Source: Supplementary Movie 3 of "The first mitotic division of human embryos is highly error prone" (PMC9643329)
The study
The authors film DNA in living human embryos during the first mitotic divisions, using donated research embryos, and compare timing with clinical time-lapse films of treatment embryos.

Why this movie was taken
It is one example (embryo 3272(i)) from the egg-share-to-research group: a fresh, never frozen zygote, made by injecting one donor sperm into a mature donated egg and checked to have two pronuclei. The zona pellucida was removed and the far-red dye SiR-DNA (2 µM) added to show DNA. Widefield fluorescence, 40x oil objective, stacks of 60 planes 1.5 µm apart, every 10 or 15 min, at 37 °C and 5% CO2; the interval for this file is not stated. Single grey panel that appears contrast-inverted, so stronger signal is darker. 38 frames; the clock, probably hours:minutes, reads 08:45 in the last usable frame, which is nearly blank; none is readable in the first. No scale bar visible; the paper gives a human zygote as about 115 µm across.

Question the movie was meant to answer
What do the chromosomes do during the first mitosis of this embryo, and when?

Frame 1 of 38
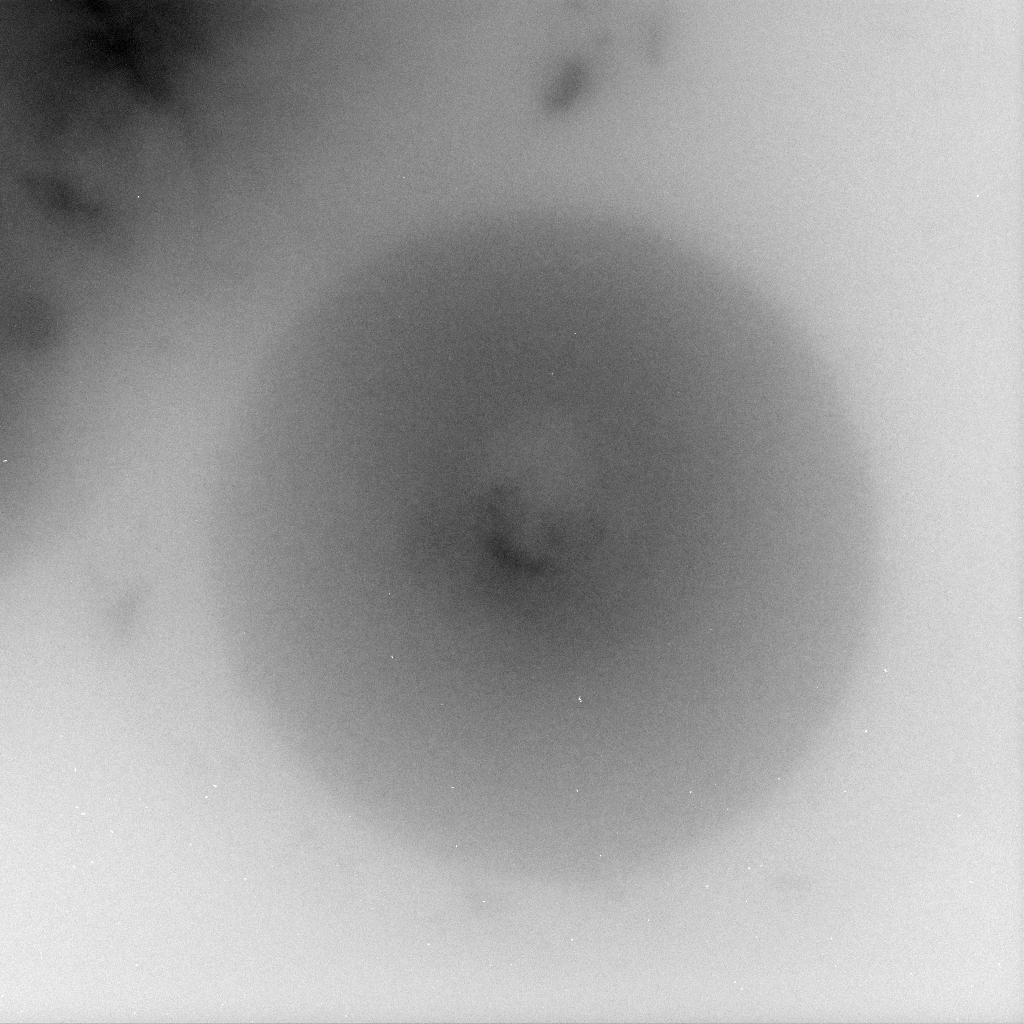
The system is a human zygote, a single cell about 115 µm across whose egg and sperm genomes begin in separate pronuclei. In human zygotes, the pronuclei meet near the cell centre and their chromatin tends to gather where they face each other. The chromosomes then condense, both envelopes break down, and spindle microtubules capture the two parental sets and align them before anaphase. Human zygotes often segregate chromosomes inaccurately, so the movie asks how long each step takes here and whether any chromosome is left behind. SiR-DNA binds DNA, so it reports chromosome position and compaction but not the spindle or envelopes.

The zygote is still one undivided, round cell, and its DNA is near the centre, consistent with pronuclei that have already migrated inward. The strongest DNA signal forms a crescent along the edge of a pale round zone roughly 20 µm wide, about the size of a pronucleus. This zone is probably nucleoplasm that excludes the diffuse cytoplasmic signal, with chromatin polarised toward its partner. I cannot separate two pronuclei in this widefield blur, so late pronuclear stage is my best reading, though envelope breakdown may have just begun. No aligned plate or separated chromosome sets are visible. The stained material outside is probably cumulus cells or remnants.

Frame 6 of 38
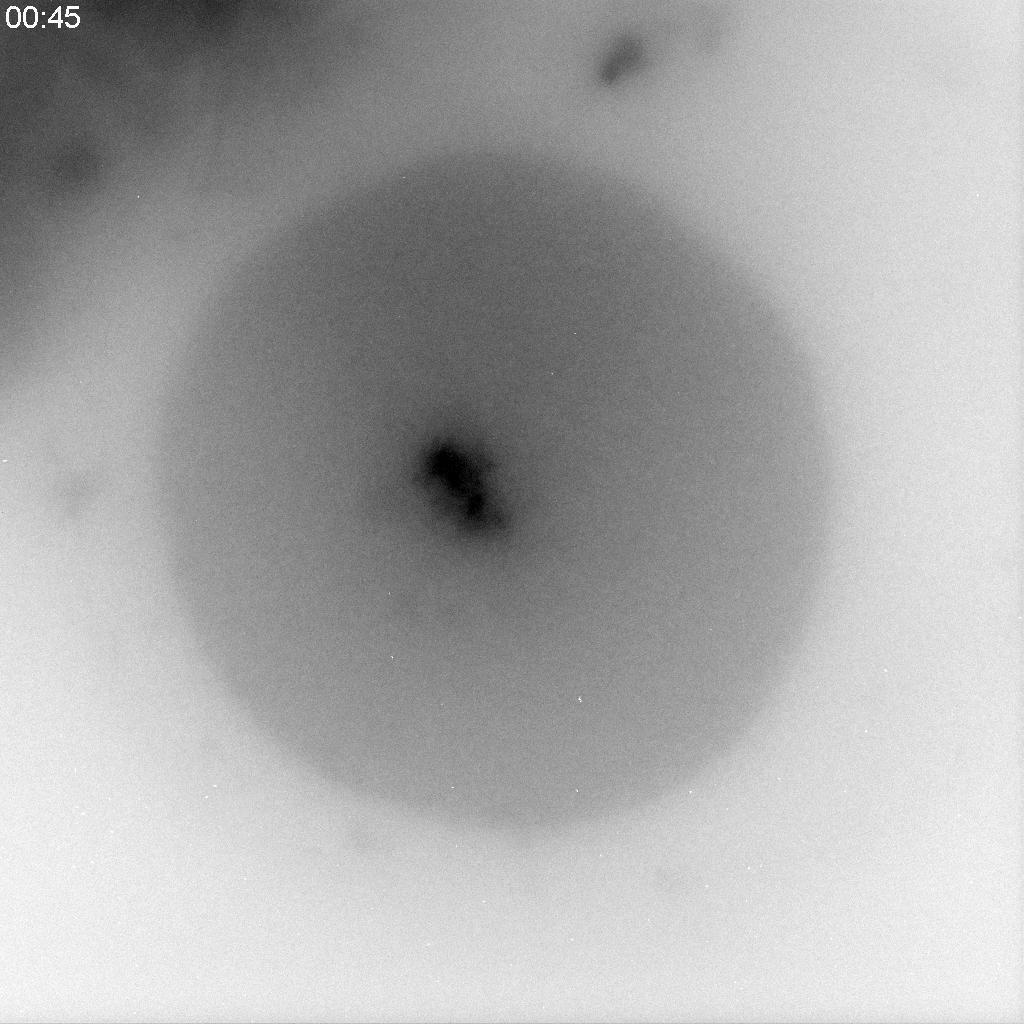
The zygote has entered mitosis: the pronuclear envelopes have probably broken down, and its chromosomes are being gathered into one cluster, as in prometaphase. The pale nucleoplasm persists beside punctate, probably condensing chromatin until just before the clock starts, supporting the late pronuclear reading. It is gone at 00:00, as expected once nuclear contents mix with cytoplasm, so the authors probably set time zero at envelope breakdown.

By then, the DNA already forms a ragged band roughly 25 µm long. It becomes denser and curved by 00:15, then shortens and turns into an oblique clump about 20 µm long by 00:45. Gathering is therefore fast at first, followed by slower compaction and reorientation. Microtubules and motors of a forming spindle probably drive this, with crowding and condensation strengthening the SiR-DNA signal. The turn could reflect spindle rotation or a changed view of the cluster.

The cluster remains lumpy, so alignment is probably incomplete; no separation into two sets or isolated chromosome is evident.

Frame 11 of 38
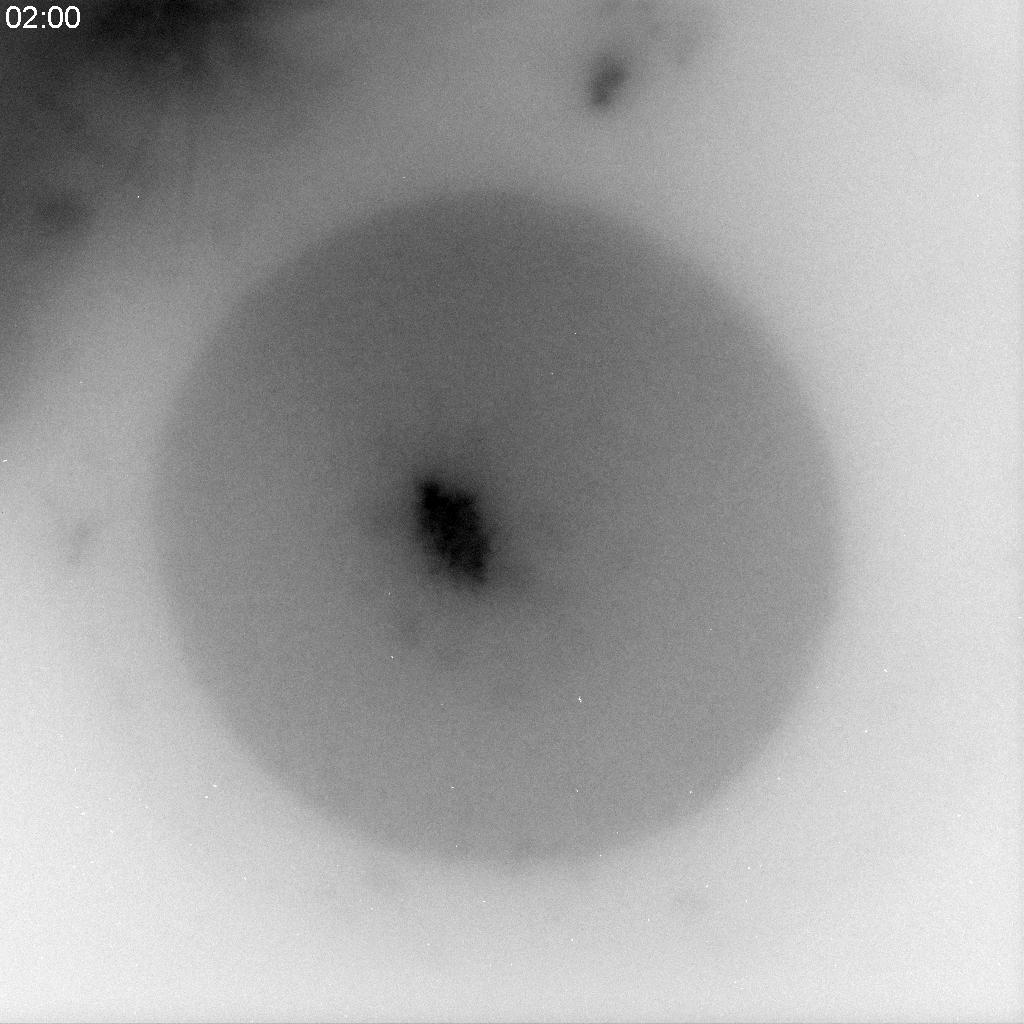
The zygote is still in prometaphase, and its chromosomes are probably jostling toward alignment without yet separating. The cluster keeps nearly the same outline throughout, about 20 µm long and 10 µm thick, so the change is in how tightly DNA is packed inside it. Between 01:00 and 01:30 gaps and rod-like pieces, probably chromosome arms, show within it and its densest core shrinks by about a third. The core then grows again, and by 02:00 the cluster is a more uniform block with a clearer edge. Chromosomes being captured, released and recaptured by microtubules could produce this loosening, although tilt or focus could add to it. The later packing suggests that more chromosomes are nearing the spindle equator. The oblique axis is largely kept, so the earlier reorientation has slowed.

The block is still jagged, so I would call it approaching metaphase rather than a settled plate. Two hours after time zero, anaphase has not begun. Unattached kinetochores could be delaying it through the spindle checkpoint, but this dye cannot show that. No clearly isolated chromosome is visible; the faint round patches around the cluster are much weaker and could be cytoplasmic granules, which take up a DNA dye in other human zygotes (PMC11199590).

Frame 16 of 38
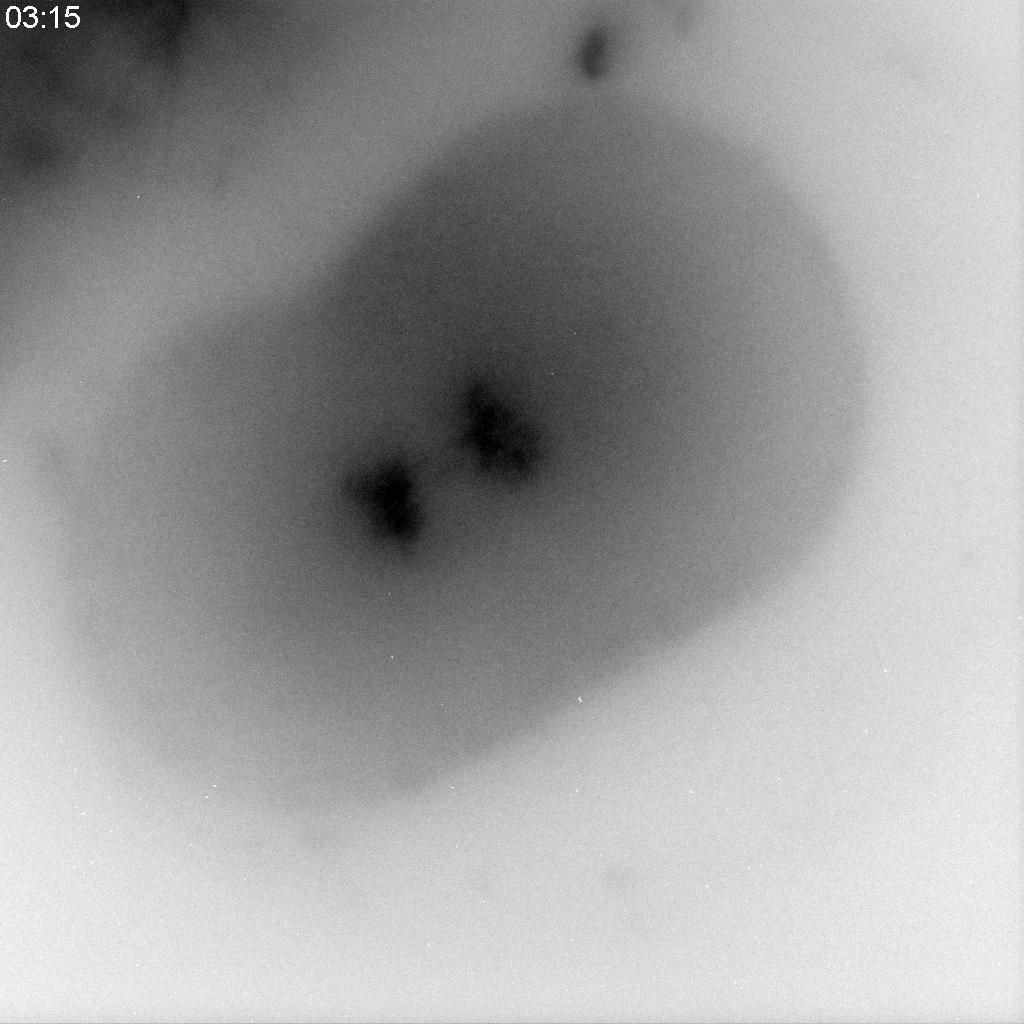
The zygote has gone through anaphase and begun cytokinesis. The chromosomes still form a compact, metaphase-like plate about 8 µm thick at 02:15. By 02:30 the mass is less dense and has widened to about 15 µm along the plate's short axis without lengthening, so sisters have probably begun to part, though a tilting plate could look alike. At 02:45 two partly split sets lie roughly 12 µm apart, with strands across the gap that are probably chromosome arms. The sets are distinct by 03:00, about 14 µm apart, and reach roughly 22 µm by 03:15. Loss of sister cohesion, followed by spindle forces pulling and pushing the sets apart, would explain the separation. Its slow step before 03:00 could mean that arms still hold the sets back, or that the spindle points partly out of the plane.

The cell elongates along the separation axis by 03:00. At 03:15 a furrow indents one side between the sets while the opposite side has flattened, probably because spindle signals activate actomyosin at the equatorial cortex.

Each set looks denser, its lumps merging. Faint signal between them could be trailing chromatin or blur, so I cannot yet call a lagging chromosome.

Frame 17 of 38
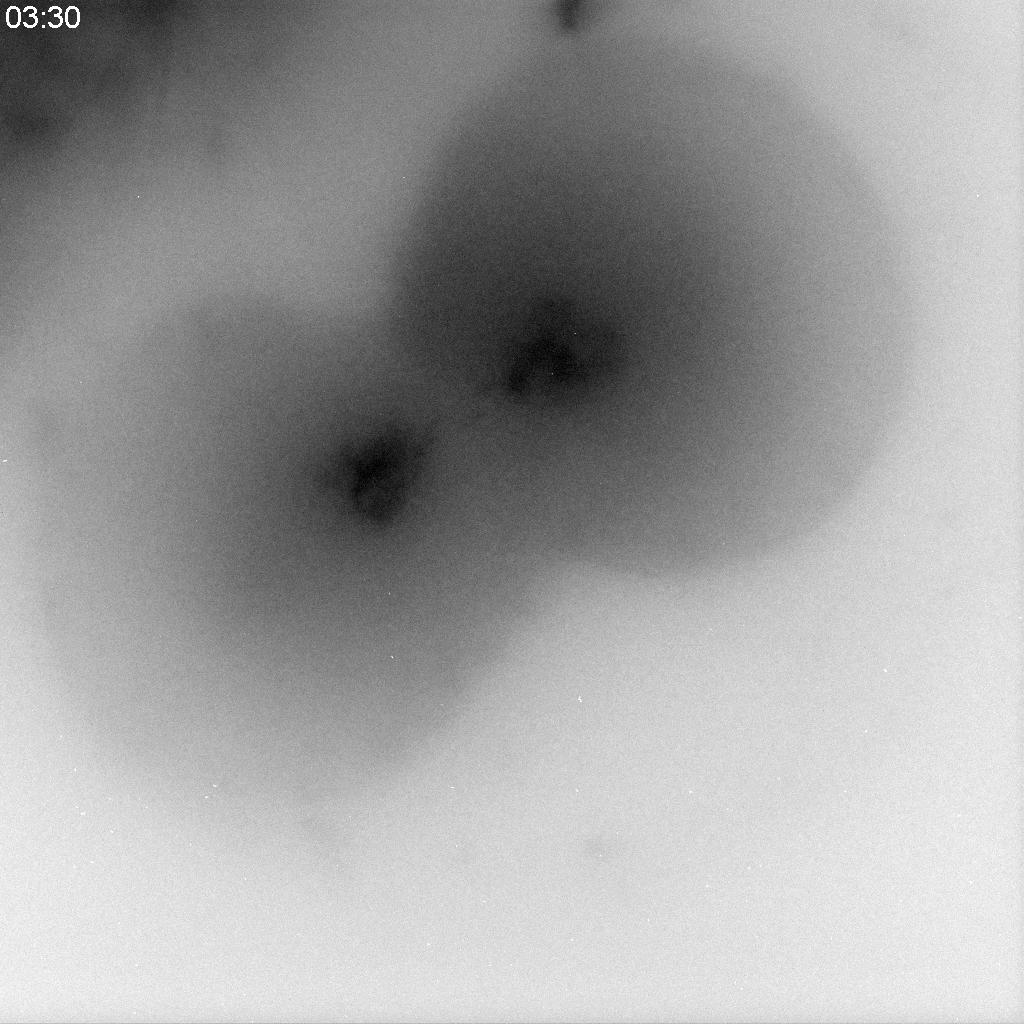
The zygote is now in late anaphase or telophase, and cytokinesis is well advanced. The two chromosome sets move from about 22 to 37 µm apart in 15 minutes, nearly twice the distance gained in the previous 15 minutes, so separation is speeding up. This probably reflects continued spindle elongation, helped by the two halves of the cell rounding away from each other. The furrow now cuts in from both sides, narrowing the neck from roughly 85 to 55 µm between two similarly sized future blastomeres. An actomyosin ring tightening at the equator would explain this.

Each set has become looser and fainter, with paler gaps inside. That could be early decondensation as envelopes start to re-form, or a tilt or focus change.

Both sets have a tapered extension facing the other, and a faint, broken streak runs between them across the furrow plane. This strengthens the case for trailing chromatin, perhaps a lagging chromosome or bridge, but it is too weak to be certain.

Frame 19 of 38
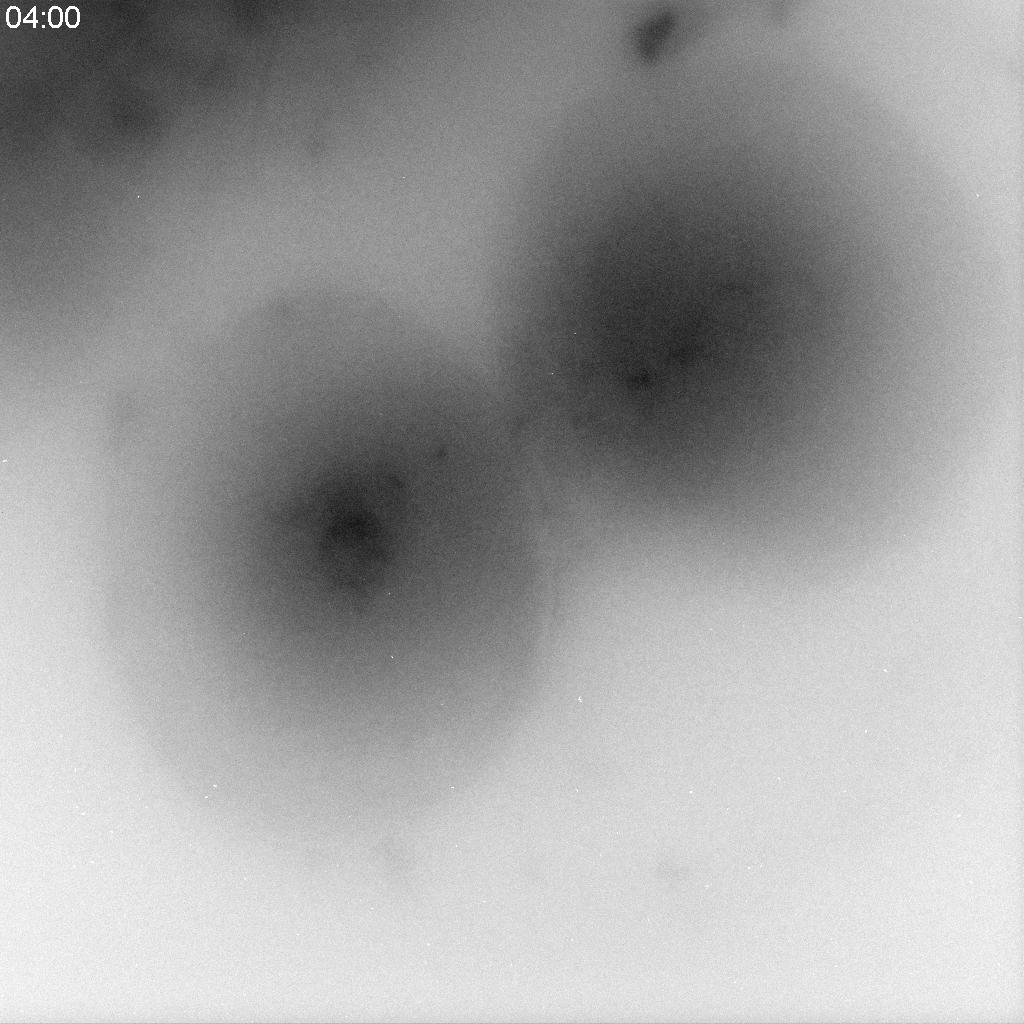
The zygote has become two similarly sized blastomeres, and its chromosomes are probably in telophase. The neck is already narrow at 03:45, and by 04:00 the two rounded cells meet at only a small contact, so furrow ingression looks essentially complete. This widefield view cannot show whether the last cytoplasmic bridge has been cut. The DNA masses move from about 37 to 58 µm apart by 03:45, then only to about 66 µm, as expected when spindle elongation and cell rounding near their end.

At 03:45 a beaded DNA trail crosses the neck. By 04:00 it has broken up into separate spots, including one well outside the main mass in one blastomere, another in its sister, and a possible faint one at the contact itself. This strengthens the case for lagging chromosomes or fragments, which could form micronuclei if envelopes enclose them separately.

The main masses fade unequally. One stays compact but already has a pale centre with a partial rim, which could be an early re-forming nucleus; the other is nearly lost in haze. Decondensation could contribute, but defocus could explain the difference.

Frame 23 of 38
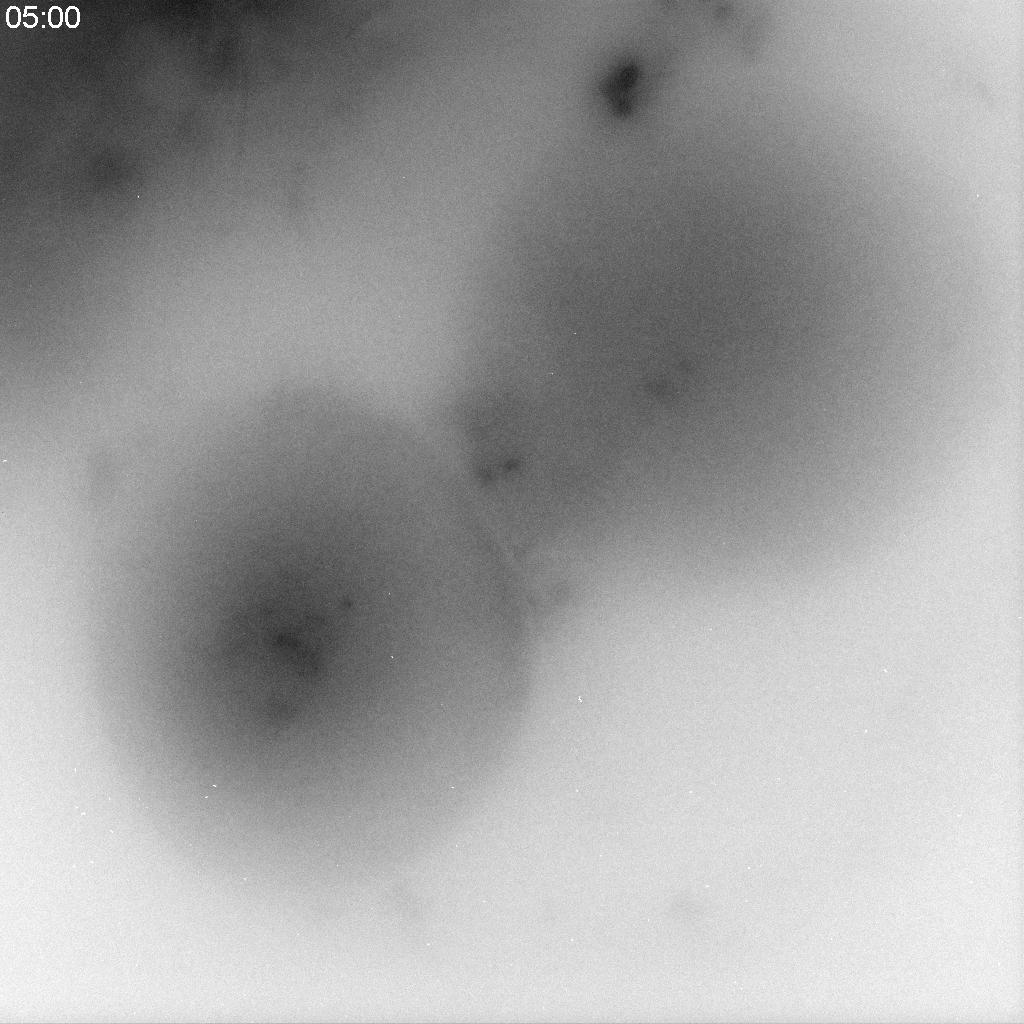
The blastomere with the visible DNA mass is probably leaving telophase and rebuilding a nucleus. By 04:15 its compact clump has loosened and spread to roughly 20 µm, forming two adjoining lobes, at least one with a pale centre and a rim. It then fades into an irregular arc and patches by 05:00. Chromatin decondensing within a re-forming envelope would explain this, although defocus could add to the fading. The shape could be a lobed nucleus or several small ones, which were common in other human two-cell embryos (PMC11199590), but this dye cannot show envelopes.

One DNA spot stays outside the mass throughout, coming from about 20 to 13 µm away, mostly by 04:30. It has not merged, so a micronucleus is more likely. Spots also persist in the sister, whose main nucleus I cannot make out. From 04:15, clear spots lie in a small lobe beside the contact, close to where the DNA trail had crossed the neck. Stranded chromatin is therefore the likeliest reading, though a polar body or fragment remains possible.

The two blastomeres now meet along a longer boundary, probably as they settle and adhere after cytokinesis.

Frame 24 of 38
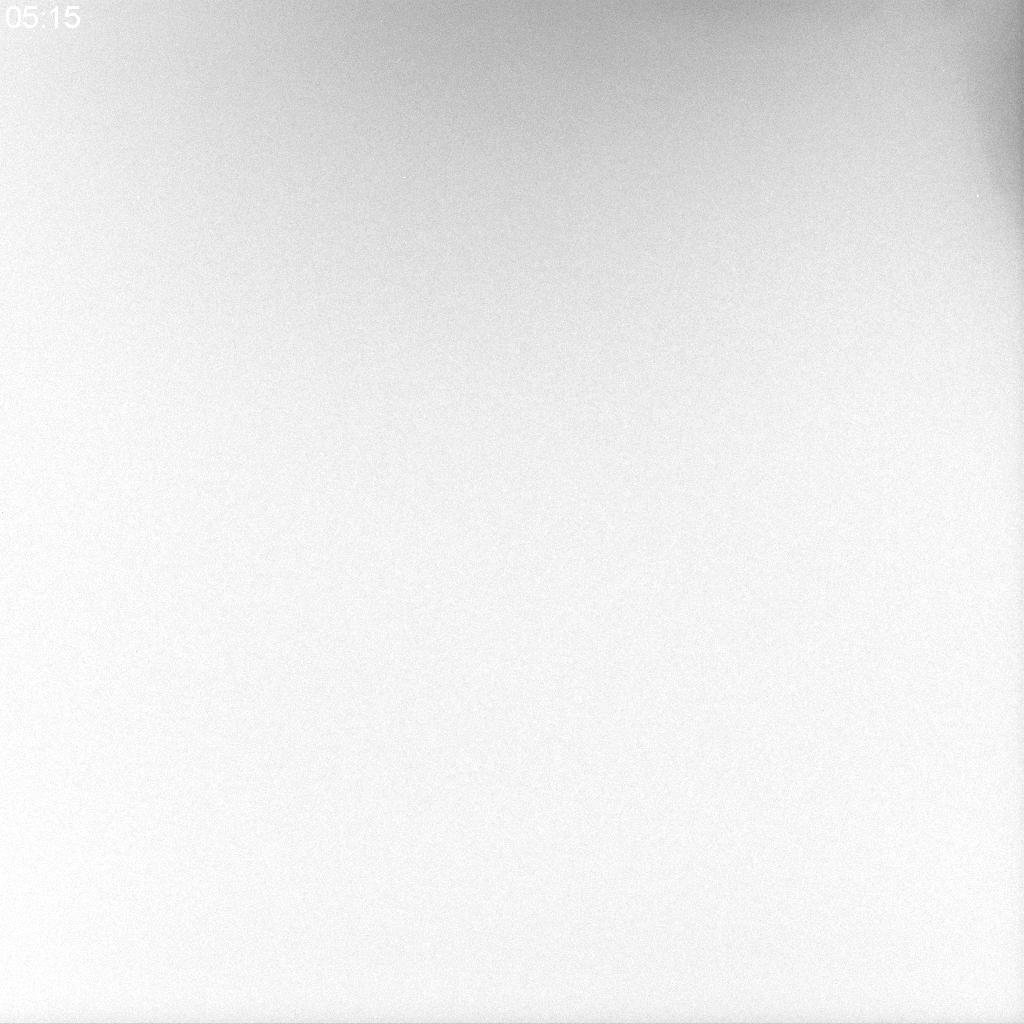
The two-cell embryo can no longer be followed: between 05:00 and 05:15 both blastomeres, their DNA and the stained material outside them all leave the view together. Only diffuse haze at one side and part of a stained edge at a corner remain, which could belong to the embryo or to neighbouring material. Lysis or dye loss would not remove everything at once within 15 minutes, so the embryo has probably shifted relative to the imaged field. Without its zona it may have drifted, though a stage or focus shift is also possible.

The loss therefore says nothing about the embryo's health. The record stops while the blastomeres were probably rebuilding nuclei, so whether the separate DNA spots persisted as micronuclei or joined a main nucleus stays open. Human two-cell embryos typically take around ten hours or more to divide again, so both blastomeres are probably continuing in interphase out of view.

